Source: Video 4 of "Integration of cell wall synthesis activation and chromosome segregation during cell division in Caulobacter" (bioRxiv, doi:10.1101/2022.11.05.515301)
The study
The authors use time-lapse imaging, genetics and single-molecule tracking in the bacterium Caulobacter crescentus to study how FtsW, an enzyme that builds cell wall at the division site, is regulated.

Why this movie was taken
It is an example of the raw tracking data for FtsW in an otherwise wild-type background. Halo-tagged FtsW is the only copy, made from its native locus. It is labelled sparsely with the dye Janelia Fluor 646, so that bright spots can be followed as single molecules. Cells were synchronised and imaged about 60-90 min later, by epifluorescence with the focus at mid-cell. Single grey-scale fluorescence panel; cell outlines are not shown, and the text does not say which spot is the tracked one. Continuous 500 ms exposures are stated; the printed clock runs from 0.0 to 29.0 s, but this file has only 36 frames, so some may have been dropped. Scale bar 500 nm.

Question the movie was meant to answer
How does a single FtsW molecule behave over time, in position and in any motion?

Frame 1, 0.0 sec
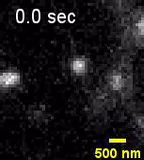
FtsW is a multi-pass inner-membrane enzyme that polymerises lipid II into glycan strands, and its partner FtsI crosslinks them into the existing wall. In Caulobacter the two work at the division site, where the FtsZ ring organises the machinery and the new septal wall drives constriction. Work in other bacteria ties FtsW/FtsI motion to activity: in E. coli, inactive complexes follow the ends of treadmilling FtsZ filaments quickly, while active ones move more slowly, driven by synthesis itself. Molecules can also sit still or diffuse in the membrane. The movie asks which of these behaviours a single FtsW shows, and whether it switches between them.

At the start, one FtsW signal near the centre of the field forms a compact, roughly diffraction-sized spot. Free diffusion would smear over a 500 ms exposure, so this molecule is probably held in a complex or moving slowly. A brighter, elongated signal at the left edge could be two nearby molecules or one that moved during the exposure. Dimmer, hazier signals to the right may be out-of-focus or mobile molecules, or cell background. Without outlines, a mid-cell position is likely from the focusing but not shown, and one frame cannot reveal motion.

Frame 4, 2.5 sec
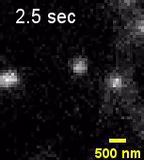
The central FtsW molecule stays held close to one site through these 2.5 s. Its compact spot moves less than 10 nm by 1.5 s and about 40 nm by 2.5 s, a little more than the localisation scatter of roughly 10 nm, which strengthens the case against free membrane diffusion. Sustained in-plane motion at the roughly 30 nm/s reported for treadmilling-coupled complexes in E. coli should have carried it about 75 nm, so that looks unlikely here. Synthesis-driven motion near 8 nm/s would cover only about 20 nm, so a slowly moving, active enzyme cannot yet be told from a wobbling, stationary one. The spot dims somewhat, which could be dye fluctuation or a small change in depth.

The left-edge signal also holds its place. The neighbour to the right sharpens from a hazy patch into a brighter, compact spot without clear displacement. That FtsW may have become more confined or come into focus, but dye fluctuation could contribute, so capture by the division machinery is only a guess. A faint, diffuse patch below and between the left-edge and central molecules is gone by 1.5 s, perhaps a mobile or bleaching FtsW.

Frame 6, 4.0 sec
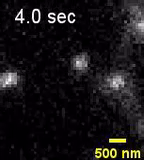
The central FtsW molecule makes its first clear displacement. It stays at its original site through 3.0 s, but by 4.0 s its still-compact spot sits roughly 90 nm away, while the left-edge signal and the right-hand neighbour shift by no more than about 15 nm, so stage drift is unlikely. The step is several times the localisation scatter and the spot has not lost brightness, so a poor localisation is unlikely too. About 90 nm in a second is too quick for synthesis-driven motion at the speeds reported in E. coli, and faster than typical treadmilling-coupled motion. A brief release and rebinding, or a short run along the membrane, is possible, as is a small local movement of its own cell. One step cannot establish directed motion. Whether the molecule keeps going, stays at the new site or returns will decide between these.

The right-hand neighbour stays in place as a bright, compact core, only slightly broader at 4.0 s. That FtsW therefore still looks confined, although capture by the division machinery remains a guess.

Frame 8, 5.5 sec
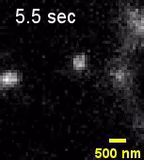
The central FtsW molecule neither continues its fast run nor returns. From 4.0 to 5.5 s its compact spot stays within about 30 nm of the new site, so the earlier displacement was real and a continuing fast run is unlikely. A small hop followed by renewed confinement now fits better, perhaps release and recapture within the division machinery. Synthesis at about 8 nm/s would move it only about 12 nm in this time, so the hold does not show whether the enzyme is active.

The right-hand neighbour behaves differently: between 4.0 and 5.0 s its core is lost, its signal dims and becomes diffuse, and its brightest part shifts by roughly 150-200 nm, while the left-edge signal stays put, arguing against stage drift. This FtsW may have loosened from its site and begun moving in the membrane, faster than synthesis would carry it. Equally, its dye may have gone dark, leaving a dimmer molecule or cell background visible, or it may have moved out of focus around the curved envelope.

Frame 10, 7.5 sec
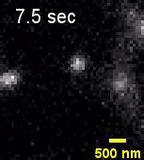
The central FtsW molecule creeps in a consistent direction rather than sitting still. In successive frames its compact spot advances partly back and away from the right-hand neighbour, by about 35 nm up to 6.5 s and another 25 nm by 7.5 s, while the left-edge signal stays within about 10 nm. Roughly 60 nm in 2 s is near 30 nm/s, close to the treadmilling-coupled speed in E. coli and faster than the roughly 8 nm/s of active enzymes there [PMC10390529]. A short, slow run fits, but so does wobble of a molecule held in the division complex, because the distance is small.

The right-hand FtsW signal is more mobile. Its brightest part moves in the same direction in both successive frames, roughly 200-250 nm in 2 s, and is somewhat more compact by the end, while the left-edge signal stays put. A simple loss of dye signal therefore looks less likely than before. About 100 nm/s is well above E. coli synthesis or typical treadmilling speeds, so slow, hindered diffusion in the membrane is probably the better explanation. Two steps through haze cannot prove directed motion, and overlapping molecules could mimic a shift.

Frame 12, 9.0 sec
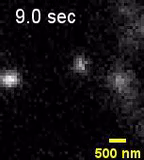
The central FtsW molecule reverses its slow creep and makes a larger displacement. It pauses through 8.0 s, then by 9.0 s its dimmer but still compact spot lies roughly 70 nm closer to the right-hand neighbour. The left-edge signal shifts about 35 nm partly the same way as it changes shape, so slight drift could account for some of this, but not all. Synthesis at the E. coli rate would cover only about 8 nm in that second, so a hop between nearby binding sites or the start of a faster run fits better. Movement that stops and reverses suggests intermittent confinement, without yet proving distinct states.

The right-hand FtsW signal becomes more diffuse and its brightest part shifts by only about 100 nm, which favours local, hindered mobility or overlapping molecules over a sustained run. The left-edge signal tightens and brightens into one peak, consistent with held FtsW. Another signal at the upper right edge fades progressively from 7.5 s, through bleaching, departure from view or a change in depth.

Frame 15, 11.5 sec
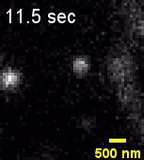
The central FtsW molecule first continues its movement, then stops and falls partly back. By 10.0 s its compact spot has gone about another 50 nm in the same direction as the shift at 9.0 s, making roughly 120 nm since 8.0 s, of which early drift may explain about 40 nm. That is some 45-60 nm/s, well above the synthesis-driven speed in E. coli, so a short run fits better than one isolated hop. It then pauses to 10.5 s and by 11.5 s has moved back about 50 nm while the left-edge FtsW stays in place. Short excursions with partial return suggest a molecule tethered to, or repeatedly recaptured by, the division machinery, and they argue against long processive travel.

The right-hand FtsW signal keeps a broad core through 10.5 s, shifting by just over 100 nm, then loses it by 11.5 s, leaving a weak haze spread over several hundred nanometres. The molecule may have escaped confinement and diffused during the exposure, but bleaching, blinking or a depth change could equally leave cell background. The haze's weak maximum should not be tracked as the same molecule.

A faint new patch appears below centre at 11.5 s, clearly above its surroundings, and could be a dim or briefly visible mobile FtsW.

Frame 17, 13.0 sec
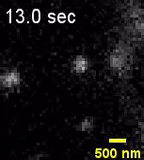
The central FtsW molecule is held, with no new hop: its spot remains compact and its centre moves only about 10-15 nm in 1.5 s, within the localisation scatter. Slow synthesis would add only about 12 nm, so binding in an idle complex and binding in an active one still look alike.

The left-edge FtsW signal loses about a third of its total brightness, broadens, and shifts its centre by about 40 nm. Dye fluctuation or defocus could contribute, but loss together with a shift also suits two neighbouring molecules of which one is fading or leaving.

The right-hand haze gathers into a weak but distinct core by 12.5 s, broader than an in-focus spot and roughly 450 nm from where the core lay at 10.5 s, and it holds through 13.0 s. One molecule may have moved through the membrane and become partly confined again, or returned to focus or from a dark dye state. A second FtsW would look the same, so continuity of identity is only a guess.

The faint patch below centre persists, brightens and becomes more compact at nearly the same place, so noise or a fleeting mobile FtsW now looks less likely. A dim, confined FtsW fits better.

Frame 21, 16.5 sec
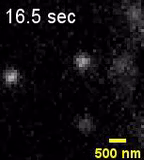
The central FtsW molecule is held until about 15.5 s and then moves. Its compact spot creeps about 35 nm from 13.0 to 15.5 s, then by 16.5 s lies roughly 70 nm further away. The left-edge FtsW and the one below centre shift by less than 30 nm in that last second, so drift explains only a small part. Synthesis at the E. coli rate would cover about 8 nm in that time, so a hop or the beginning of a faster run fits better. The new direction is almost at right angles to its movement at 8-10 s, so the molecule is not simply shuttling along one line.

The left-edge signal tightens into one round spot by 14.0 s, its centre shifting about 55 nm further, and its total brightness settles at about half its 11.5 s level. The earlier broadening was therefore not a reversible blur: probably one of two neighbouring FtsW molecules bleached or left, and one confined molecule remains. The one below centre stays at its site, though its signal broadens by 16.5 s, perhaps through local motion or defocus.

The right-hand FtsW loses its core by 14.0 s and remains a haze, so any renewed confinement was brief. Escape into membrane diffusion, a dark dye and a depth change all still fit.

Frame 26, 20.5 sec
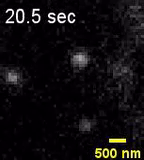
The central FtsW molecule completes a short run, then turns. Its compact spot continues the movement begun after 15.5 s, adding about 60 nm by 17.5 s before slowing, so from 15.5 to 18.0 s it has covered roughly 145 nm at nearly 60 nm/s. The left-edge FtsW and the one below centre stay within about 30 nm over that stretch, so drift is not the cause. This is its clearest directed movement so far and is far faster than synthesis-driven motion in E. coli, about 8 nm/s [PMC10390529]. It resembles treadmilling-coupled movement more, though it exceeds the typical 30 nm/s; rapid membrane motion within a confined zone, or a local shift of its own cell, is also possible.

After slowing near 18-19 s, the molecule changes course and by 20.5 s has gone about 85 nm in two same-direction steps away from the right-hand neighbour, again with no matching shift of the others. Run, slowing and turn suggest changes of state or of carrier rather than one steady journey.

The FtsW below centre dims near 18.0 s and partly recovers in place, consistent with dye fluctuation in a bound molecule. The right-hand haze forms only a weak core up to 19.0 s before spreading, again suggesting poor confinement, though low signal or defocus could do this.

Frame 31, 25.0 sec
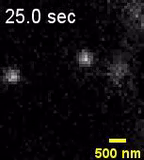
The central FtsW molecule turns back and makes another directed movement, its longest so far. It goes only about 20 nm further on its last course by 21.5 s, then its compact spot advances in every sampled frame toward the right-hand neighbour, covering roughly 175 nm by 25.0 s. The left-edge FtsW moves only about 10 nm, so drift is not the cause. At about 50 nm/s the run is several times faster than synthesis-driven motion in E. coli and nearer to, though above, the roughly 30 nm/s of treadmilling-coupled complexes there. FtsW may be riding the FtsZ dynamics, probably without processively making glycan. With the run at 15.5-18.0 s, this makes repeated short runs with reversals more likely than isolated hops, although each is short and a random walk within a confined zone could still produce some of them.

The FtsW below centre weakens in place by 22.5 s and is absent from 23.0 s on. Bleaching or a long dark state is likely, but unbinding is possible. The right-hand signal remains a haze with no stable core.

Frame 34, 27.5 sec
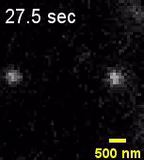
The central FtsW molecule probably ends its track here by bleaching. Its run slows and bends: the compact spot advances another 45 nm or so from 25.0 to 26.5 s, about 30 nm/s, while the left-edge FtsW moves only about 15 nm. The whole movement since 21.5 s thus reaches roughly 200 nm, and its last part is at the typical treadmilling-coupled speed in E. coli, but so short a distance cannot identify the carrier. The spot dims, then by 27.5 s at most a faint trace is left, while the left-edge FtsW stays visible in place. Loss in one sampled interval suits a single dye switching off, though blinking, unbinding into fast diffusion or a depth change could look the same.

The right-hand FtsW does the opposite: its haze condenses into an elongated core by 26.5 s and a bright, compact spot by 27.5 s, about 150 nm further along the elongation. Because the core forms while the central molecule is still present about 1 µm away, it did not originate as that molecule. A mobile FtsW may have become confined again, but refocusing, dye recovery or a new arrival also fit, and activity cannot be inferred.

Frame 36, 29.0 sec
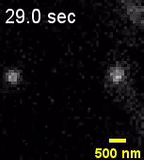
The central FtsW molecule does not reappear by the end, at 29.0 s. This favours bleaching over a brief blink, though unbinding is not excluded. The left-edge FtsW shifts by no more than localisation noise, as expected for a molecule held in a complex.

The right-hand FtsW stays confined through 28.0 s. By 29.0 s its signal is dimmer and somewhat broader, with its centre roughly 80 nm away; since the left-edge molecule does not follow, drift is unlikely. Renewed local mobility fits, but this single step could also reflect defocus or the surrounding haze.

Overall, the central FtsW alternated between holds and short movements. It was held most clearly at 0-3 s and 11.5-15.5 s, and ran about 120 nm at 8-10 s (less after allowing for drift), 145 nm at 15.5-18 s and 200 nm at 21.5-26.5 s, at roughly 40-60 nm/s and in different directions. These speeds are several times the synthesis-driven speed in E. coli and nearer to, or above, treadmilling-coupled speeds. This suggests one molecule switching between held and moving states at more than one speed. The holds could still hide slow synthesis, and confined random movement could mimic some runs, so this movie alone cannot show when the enzyme was active.

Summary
FtsW polymerises glycan strands in the inner membrane, and with FtsI it builds septal wall at the FtsZ-organised division site. Here the central FtsW stayed a compact spot, so it was probably held in a complex rather than diffusing freely. It was held to 3.0 s, stepped about 90 nm by 4.0 s, crept partly back by 7.5 s, then ran about 120 nm at 8-10 s (some of it perhaps drift) and fell back about 50 nm. After a hold at 11.5-15.5 s it ran about 145 nm by 18.0 s, turned and went about 130 nm by 21.5 s, then reversed and covered about 200 nm by 26.5 s. It was essentially gone by 27.5 s, probably by bleaching. The left-edge signal stayed near one site but became rounder and lost about half its brightness between 11.5 and 14.0 s. The FtsW below centre appeared at 11.5 s, stayed near its site and was gone by 23.0 s. The right-hand signal alternated between a core and haze, then was compact again at 27.5-28.0 s and broader at 29.0 s. That suggests hindered mobility, but focus changes, dye blinking or successive molecules could look similar.

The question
Partly. One central FtsW, if it is the tracked molecule, stayed within a region of about 350 by 180 nm and switched between holds and short movements at different speeds and in different directions. The holds are clearest at 0-3.0 and 11.5-15.5 s; the best evidence for directed motion is 15.5-18.0 s (nearly 60 nm/s) and 21.5-25.0 s (about 50 nm/s, slowing to about 30). In E. coli, active complexes move at about 8 nm/s and inactive, treadmilling-coupled ones at about 30 nm/s [PMC10390529], so these runs are unlikely to be synthesis-driven, but FtsZ is not shown. Successive steps tend to keep direction, yet confined random movement could produce runs this short. Slow synthesis could hide in the holds, projection can hide motion around the envelope, and the molecule's own cell could shift slightly. With missing frames, no outlines and one track, neither typical behaviour nor enzyme activity can be determined.

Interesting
1. The central FtsW does not move along a single line: its run at 15.5-18.0 s is nearly at right angles to those at 8-10 and 21.5-25.0 s. A ring seen edge-on would confine motion to one line, so a tilted or broad ring, brief departures from it or movement of the cell may contribute; the reversal near 21.5 s could also be one path around the cell edge seen in projection. Confidence is low to moderate. Three-dimensional tracking with cell outlines and labelled FtsZ would test this.

2. The left-edge FtsW signal changes from elongated to round while its total brightness halves and its centre shifts by roughly 100 nm between 11.5 and 14.0 s. Two neighbouring molecules probably became one, by bleaching or departure. Confidence is moderate, because the fall spans several frames and the signal meets the image edge. Step-bleaching analysis in a wider field would test it.

3. The right-hand core repeatedly forms and disperses, possibly reversible capture by the division machinery. Confidence is low. Faster, two-colour tracking with an FtsZ-ring marker, compared with fixed cells, would distinguish capture from blinking and defocus.

